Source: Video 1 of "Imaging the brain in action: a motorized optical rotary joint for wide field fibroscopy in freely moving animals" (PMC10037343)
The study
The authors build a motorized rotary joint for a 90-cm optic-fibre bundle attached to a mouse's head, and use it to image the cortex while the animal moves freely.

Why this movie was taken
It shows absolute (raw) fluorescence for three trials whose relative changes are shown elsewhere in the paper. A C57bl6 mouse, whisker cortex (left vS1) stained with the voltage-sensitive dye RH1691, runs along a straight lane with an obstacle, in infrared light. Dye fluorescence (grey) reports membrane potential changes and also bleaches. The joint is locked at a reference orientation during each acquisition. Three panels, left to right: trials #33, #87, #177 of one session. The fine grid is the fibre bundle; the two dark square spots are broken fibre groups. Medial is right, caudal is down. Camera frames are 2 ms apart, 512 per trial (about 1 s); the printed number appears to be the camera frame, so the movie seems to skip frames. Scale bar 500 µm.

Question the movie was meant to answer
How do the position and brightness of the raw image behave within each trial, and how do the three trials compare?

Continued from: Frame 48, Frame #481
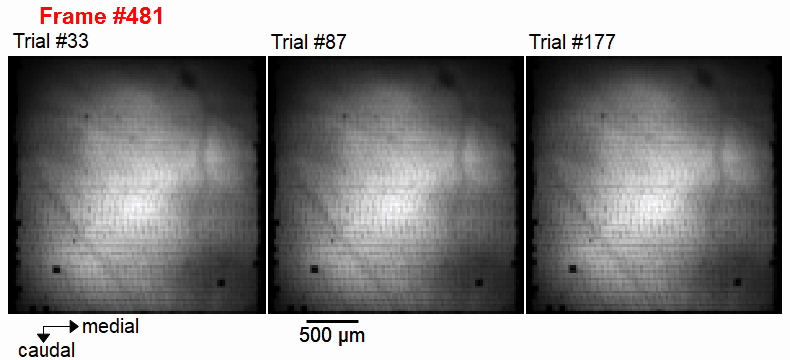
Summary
In a running mouse's whisker cortex, whisker input reaches columns mainly through the thalamus and spreads along local axons. RH1691 in cell membranes reports the summed, mostly subthreshold depolarization, which in other work changed fluorescence by about 0.7% for one whisker deflection (PMC4408844). This raw view is therefore dominated by resting dye, probably including dye on glia and silent neurons, along with uneven illumination and shading by vessels.

From frame #1 to #481, about 960 ms by the 2 ms camera interval, the central cortex stayed within about 1% in trials #33, #87 and #177, with no spreading front. The dim rostrolateral margin did change: it rose and fell by about 3 to 7% in an arc along the edge, with reversals within tens of milliseconds, and ended brighter than midway through the trial in #33 and #87. The arc is too large, too fixed in place and too reversible to be an ordinary voltage response or bleaching. The oblique caudolateral and curved medial vessels stayed in place to within a couple of micrometres in each trial, although several strides and perhaps nine to eleven heartbeats probably passed.

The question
Position is very stable. Within each trial the vessels stay in register with the broken fibre groups, and trial #177 differs from #33 by only about 10 µm, less than half a camera pixel. Because the fibres are fixed to the head, this shows little brain movement relative to the skull and consistent tissue sampling across trials. Brightness is nearly constant in the centre but not at the rostrolateral margin. Bleaching and overall dye loss cannot be judged: the brightest fibres sit at the top of the grey scale in every frame of every trial, so an even dimming could have been scaled or clipped away. The three trials look alike in pattern but are not identical: relative to the centre, the rostrolateral margin is roughly 13 to 19% brighter in #177 than in #33, and the medial cortex a few percent dimmer. Voltage responses of half a percent or less would be missed.

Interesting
1. The rostrolateral margin brightens and dims along an arc, with partly similar timing in the three trials and a late rise in #33 and #87. The change carries the fibre pattern, so it enters at the brain end of the bundle. Infrared lane light leaking in around the window as the head moves, a shifting fluid film or a slight tilt of the cortex could cause it (low to moderate confidence). Recording with the dye excitation off, and with the lane light off, while tracking the head would separate these. Until then, relative changes measured near this margin should be read with care.

2. A dark oval spot lies at the rostral end of the curved medial vessel in every trial. It could be where a vein dives into the cortex, or a small bleed. Its link to the vessel makes blood plausible, but a fibre defect is possible (low to moderate confidence). Green-light reflectance before and after staining, with the bundle repositioned, would distinguish these.

3. A bright patch borders the medial side of the curved vessel, and the caudomedial cortex stays dim in all trials. Dye may have entered these areas unequally, or vessels, surface depth and illumination may explain the pattern (low confidence). Histology of dye depth, an even-illumination correction and comparing whisker-evoked fractional responses across regions would test this.

